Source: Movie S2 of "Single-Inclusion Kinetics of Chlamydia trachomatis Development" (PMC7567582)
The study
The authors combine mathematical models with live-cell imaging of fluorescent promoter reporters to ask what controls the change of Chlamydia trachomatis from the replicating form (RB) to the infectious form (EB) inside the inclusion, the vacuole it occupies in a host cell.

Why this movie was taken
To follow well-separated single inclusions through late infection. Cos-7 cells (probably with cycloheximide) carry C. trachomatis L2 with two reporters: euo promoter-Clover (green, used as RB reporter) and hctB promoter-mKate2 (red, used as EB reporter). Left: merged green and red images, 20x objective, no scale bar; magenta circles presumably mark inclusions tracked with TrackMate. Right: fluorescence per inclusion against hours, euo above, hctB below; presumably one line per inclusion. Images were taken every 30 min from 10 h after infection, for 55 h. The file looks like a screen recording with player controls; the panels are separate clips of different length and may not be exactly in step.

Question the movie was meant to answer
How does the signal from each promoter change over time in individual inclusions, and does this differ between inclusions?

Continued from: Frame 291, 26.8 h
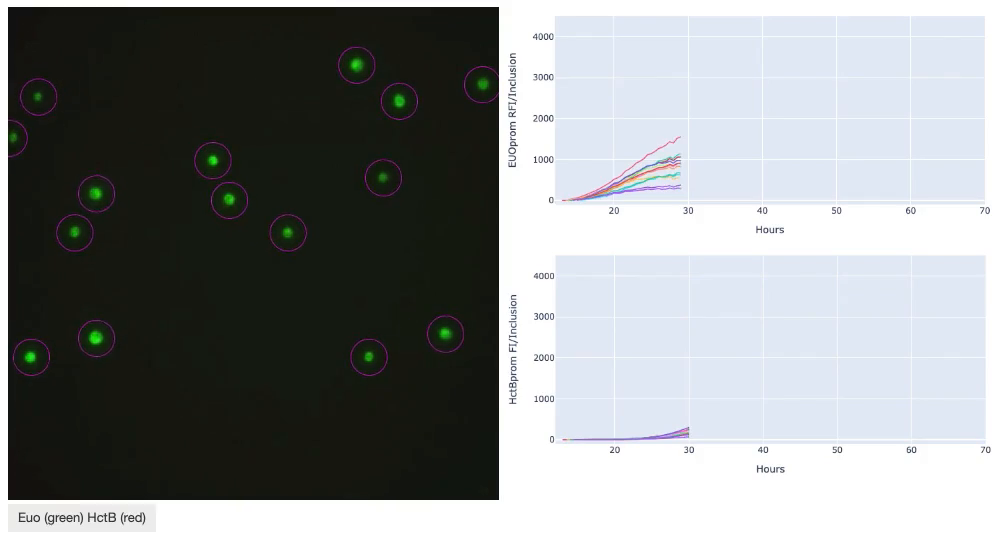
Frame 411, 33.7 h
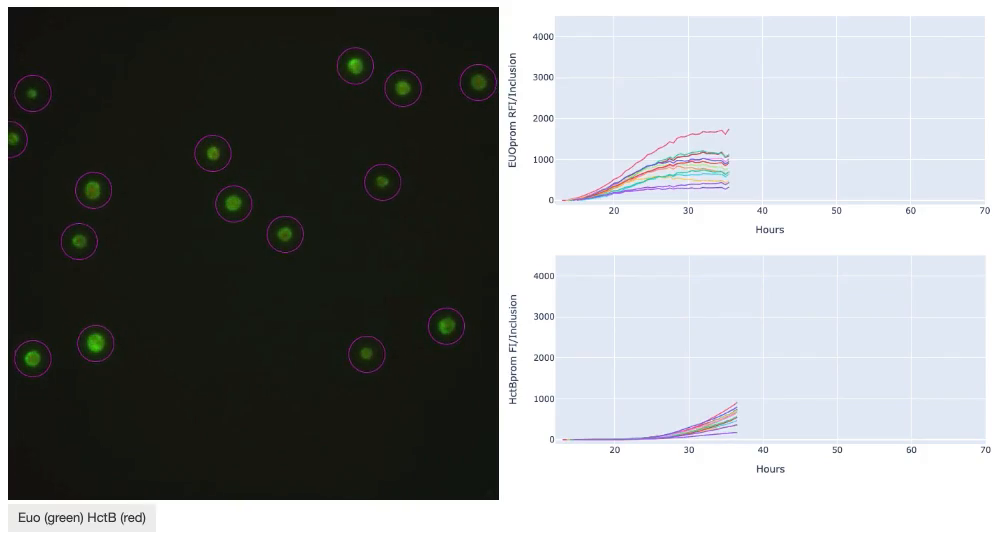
The inclusions have moved into sustained EB production while their RB signal levels off. The mKate2 traces roughly triple in 6.5 h, to about 180 to 900 units, so the lowest inclusion keeps a similar pace in proportion to its smaller signal. mKate2 now shows in the merged image, mostly in the interior of the larger inclusions, while Clover stays stronger in patches toward the edge. That fits other work placing RBs near the inclusion membrane and EBs in the lumen, though single bacteria are not resolved.

Clover plateaus near 30 to 33 h at about 300 to 1700 units, and some middle traces sag. The dip near 35 h is shared by many inclusions, so it is probably an imaging effect. RB number may be nearly steady, with division offset by conversion, or euo activity may have fallen. My earlier assumption of stable Clover needs care: continued synthesis could plateau only if turnover or bleaching balances it. Inclusions keep enlarging, so growth has not stopped.

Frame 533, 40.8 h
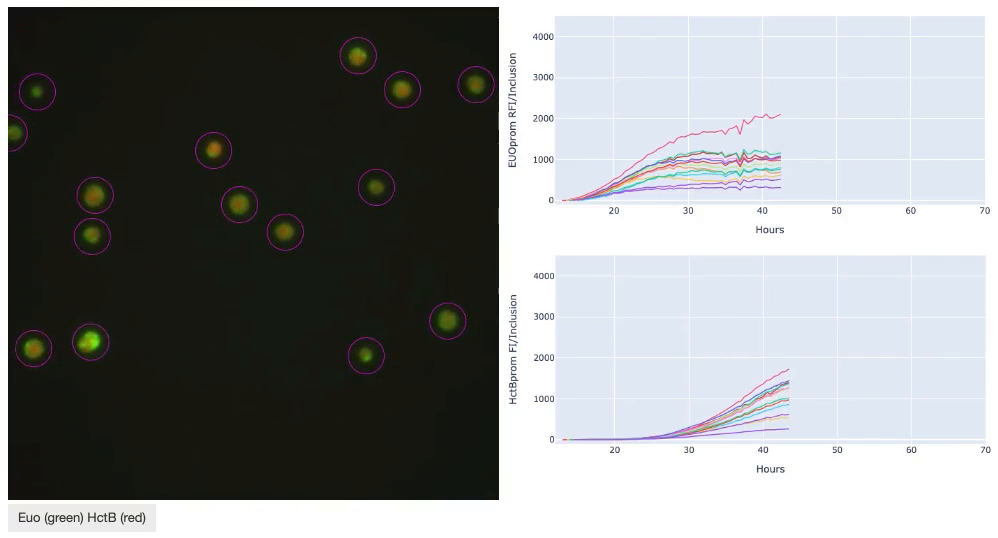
The inclusions now make EBs at a roughly constant rate from an RB pool that, in most of them, is no longer growing. In 7 h the top mKate2 trace goes from about 900 to 1700 units, so the earlier steep acceleration has become nearly linear, with slight slowing in several traces. Most Clover traces stay flat at about 300 to 1200 units. A steady RB population whose divisions are balanced by conversion would give this pattern, although falling euo activity offset by stable Clover could look similar. The sharp shared Clover dip near 37 h is probably an imaging effect.

Inclusions differ in reporter balance: mKate2 now colours much of the interior of most, while one stays strongly Clover-rich. The top Clover trace also keeps rising, to about 2100, so its RBs may still be expanding. The lowest mKate2 trace gains only about half, while the top one nearly doubles, so the proportional pace I described at 33.7 h no longer holds; its RB pool may be converting or dividing more slowly.

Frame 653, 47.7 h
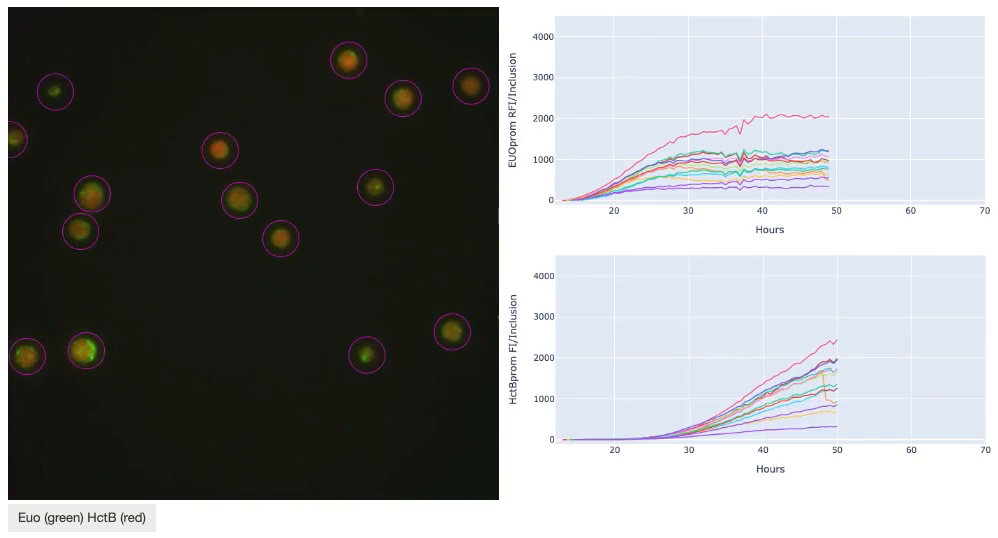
The inclusions keep adding EBs at a nearly constant rate while the RB pool stays level. The top mKate2 trace climbs from about 1700 to 2400 units, much the same pace as before, and most Clover traces stay flat. A steady RB population that divides and converts would explain both, though stable Clover could mask falling euo activity. The top Clover trace has now levelled near 2050, so the late expansion I suggested at 40.8 h did not continue.

In the most Clover-rich inclusion, Clover draws into a crescent along one edge while mKate2 fills the rest. This supports RBs lying near the inclusion membrane and EBs accumulating inside. The smallest inclusion stays mostly Clover, and the lowest mKate2 trace gains only about a quarter.

One mKate2 trace falls abruptly from about 1600 to 900 near 48.5 h, and the matching Clover trace drops from about 700 to 500. A joint loss suggests that one inclusion has lost contents. The plots run slightly ahead of the microscopy, where every inclusion is still intact, so the cause cannot be seen yet.

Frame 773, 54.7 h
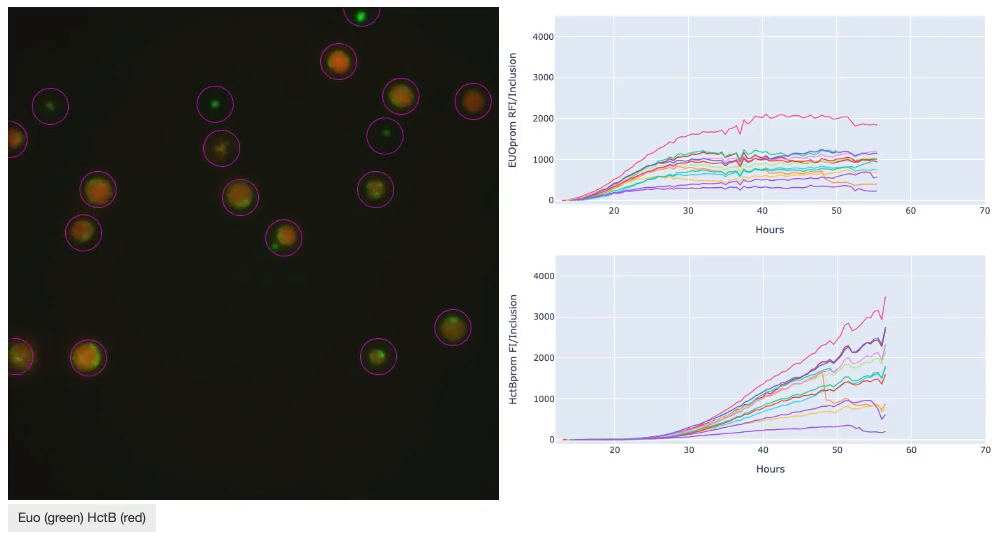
The system is now splitting: most inclusions keep making EBs, one has collapsed, and new infections are probably starting. The top mKate2 trace climbs from about 2400 to 3500 units while most Clover traces stay flat, although the top Clover trace steps down from about 2050 to 1850 near 52 h. The sharp swings shared by many inclusions are probably imaging effects. Between 48.2 and 48.7 h, one compact, mKate2-rich inclusion shrinks to a dim, irregular remnant, losing over half its mKate2 and some 40% of its Clover. That accounts for the abrupt fall of one mKate2 trace, and its Clover trace sinks to about 400, so loss of contents through rupture or host-cell lysis is likely. The smallest inclusion fades in both reporters more gradually, between about 51.5 and 54 h.

Four compact, Clover-only spots appear between 48 and 50 h and brighten in new places, one beside the remnant and one touching an older inclusion. They resemble young RB-stage inclusions, probably founded by released EBs. Because primary inclusions needed at least 12 h to become detectable, these bacteria probably entered before that rupture, from earlier or unseen release; delayed EB-to-RB conversion is also possible.

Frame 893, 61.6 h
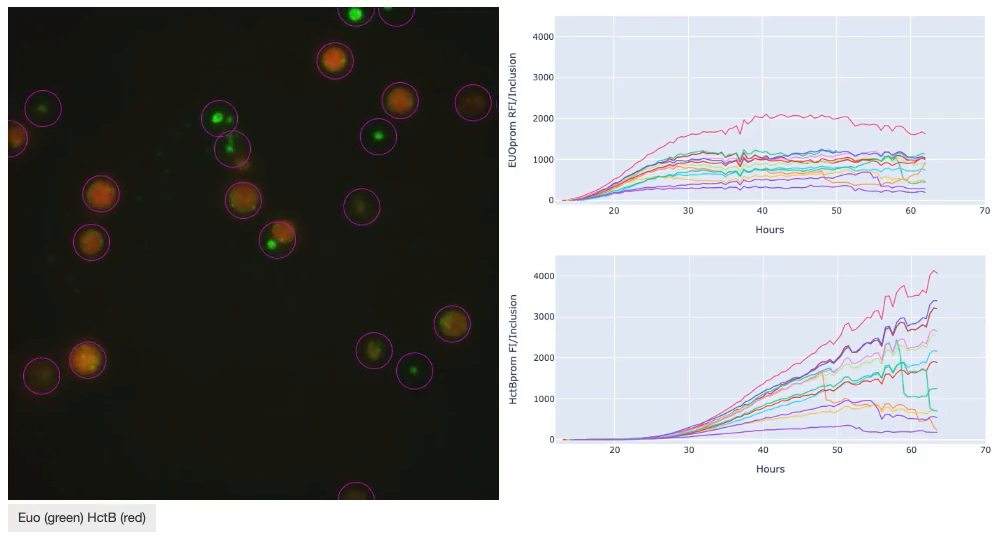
More inclusions are now ending their cycle, at very different EB loads, while others keep maturing. A small, Clover-rich inclusion loses about 60% of both reporters between 54.5 and 56 h, just after its Clover had still been rising. An mKate2-rich one near the field edge loses over half of both between 56.5 and 57.5 h, and another near the opposite edge most of both between 58 and 59.5 h. The first and third match steep falls in both plots. Such fast, joint losses support rupture or host-cell lysis; in other work, inclusion rupture is quickly followed by lysis of the host cell [PMC5353685]. A second steep mKate2 fall, near 62 h, runs ahead of the microscopy, so its inclusion cannot be identified yet.

In the brightest surviving inclusion, mKate2 climbs from about 3500 to 4100 units while Clover slips from about 1850 to 1600. EBs probably still accumulate as the RB pool shrinks or lowers euo activity, though bleaching could contribute to the Clover decline.

The young inclusions brighten strongly in Clover without clear mKate2, repeating the RB-first order of the primaries. Several now lie beside the earlier ruptured remnant, and fainter ones trail away from it, consistent with local reinfection. One orange trace regains Clover as its mKate2 collapses, probably because tracking now includes these newcomers, not because the old RBs recovered.

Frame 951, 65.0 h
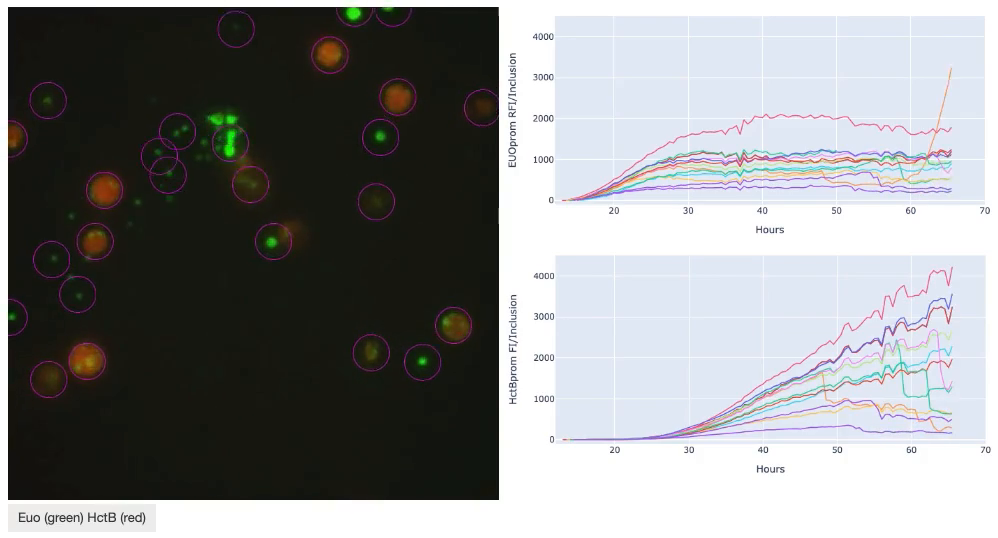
The primary infections are breaking down one by one as a second generation expands. The mKate2-rich inclusion beside a bright young one loses its compact outline between 62.2 and 62.7 h, leaving a diffuse haze. It is probably the source of the mKate2 fall from about 1700 to 700 near 62 h, and the young neighbour stays intact. Another, below the young cluster, collapses into irregular Clover-bearing streaks between about 63.6 and 64 h, then dims, matching an mKate2 fall from about 2700 to 1200 units. Rupture or host-cell lysis probably explains both losses.

Many faint Clover-only spots now brighten around the cluster and in a trail leading away from it. They rose above background at about 60.5 to 62 h, 12 to 13 h after the first rupture, close to the delay before the first primaries became detectable, so they fit infection by EBs released there. The orange Clover trace soars to about 3200 units with mKate2 near 250, supporting several young RB-rich inclusions sharing one tracked region.

The brightest primary's Clover recovers to about 1750, so my 61.6 h suggestion of a shrinking RB pool is weakened.

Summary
*Chlamydia trachomatis* grows inside a vacuole, first multiplying as RBs and then continually diverting progeny into non-dividing EBs. Neither reporter is detectable at 10 h. Clover lifts from about 12.5 h, and most inclusions emerge by 16 h and expand in place, consistent with RB multiplication. mKate2 leaves baseline at about 24 to 25 h on the plots, steepens, and climbs nearly linearly from about 36 h, after Clover has levelled off in most inclusions. This fits a near-steady RB pool in which division is balanced by conversion. Stable Clover alone could hide falling euo activity, but in other work a short-lived euo reporter also plateaus and counted RBs stay level [PMC10134819].

From about 48 h, inclusions lose both reporters one by one, seven of fifteen by 65 h, most within an hour or two and some with visible collapse, probably through rupture or host-cell lysis. A few Clover-only spots appear at 48 to 50 h, too soon to come from the first rupture seen. Many more rise at about 60.5 to 62 h, trailing from that rupture site 12 to 13 h after it, so they are probably second-generation inclusions founded by its EBs. The brightest primaries survive to the end.

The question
The movie answers this largely. In each inclusion Clover rises first and levels off between about 25 and 33 h, whereas mKate2 leaves baseline about 10 h after Clover did and climbs for tens of hours. Inclusions share this order and similar onset times, but differ about fivefold in level: at 33.7 h Clover spans roughly 300 to 1700 units and mKate2 180 to 900. The two are linked: inclusions with a higher Clover plateau generally gain mKate2 faster (rank correlation about 0.86 in 13 inclusions measured in the merged image), as in other work [PMC10134819]. Late fates diverge through abrupt losses (48 to 64 h).

The movie does not give RB and EB numbers or instantaneous promoter activity. Reporter stability, bleaching and shared intensity swings intervene. Small onset differences are hidden near zero, and late traces can include newcomers, as the orange Clover trace probably does.

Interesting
1. Inclusions of very different Clover level start mKate2 almost together: 12 of 13 reach a tenth of their 40 to 47 h level within about 2.5 h of each other, and the exception, an early one, is dim. The number of RBs may therefore set the rate of EB production while a schedule within each bacterium sets its start, instead of RB crowding or inclusion size. Confidence is moderate, because the scale hides early differences. Varying the infecting dose or slowing division, with sensitive onset measurement, would test this.

2. Inclusions collapse at very different mKate2 levels, from among the lowest to about 2700 units, while the brightest, above 4000, persists to 65 h. EB load alone may not trigger release; host-cell condition may matter. Confidence is low to moderate, from seven losses. Imaging many inclusions with membrane and host-death markers would test it and separate lysis from extrusion.

3. Clover extends closer to inclusion edges than mKate2 (33.7 and 47.7 h). Membrane contact may help maintain RBs, or EBs may simply detach into the lumen. I am fairly confident of the pattern but not its cause. Confocal imaging with an inclusion-membrane marker, following single bacteria through detachment and hctB onset, would show which comes first.

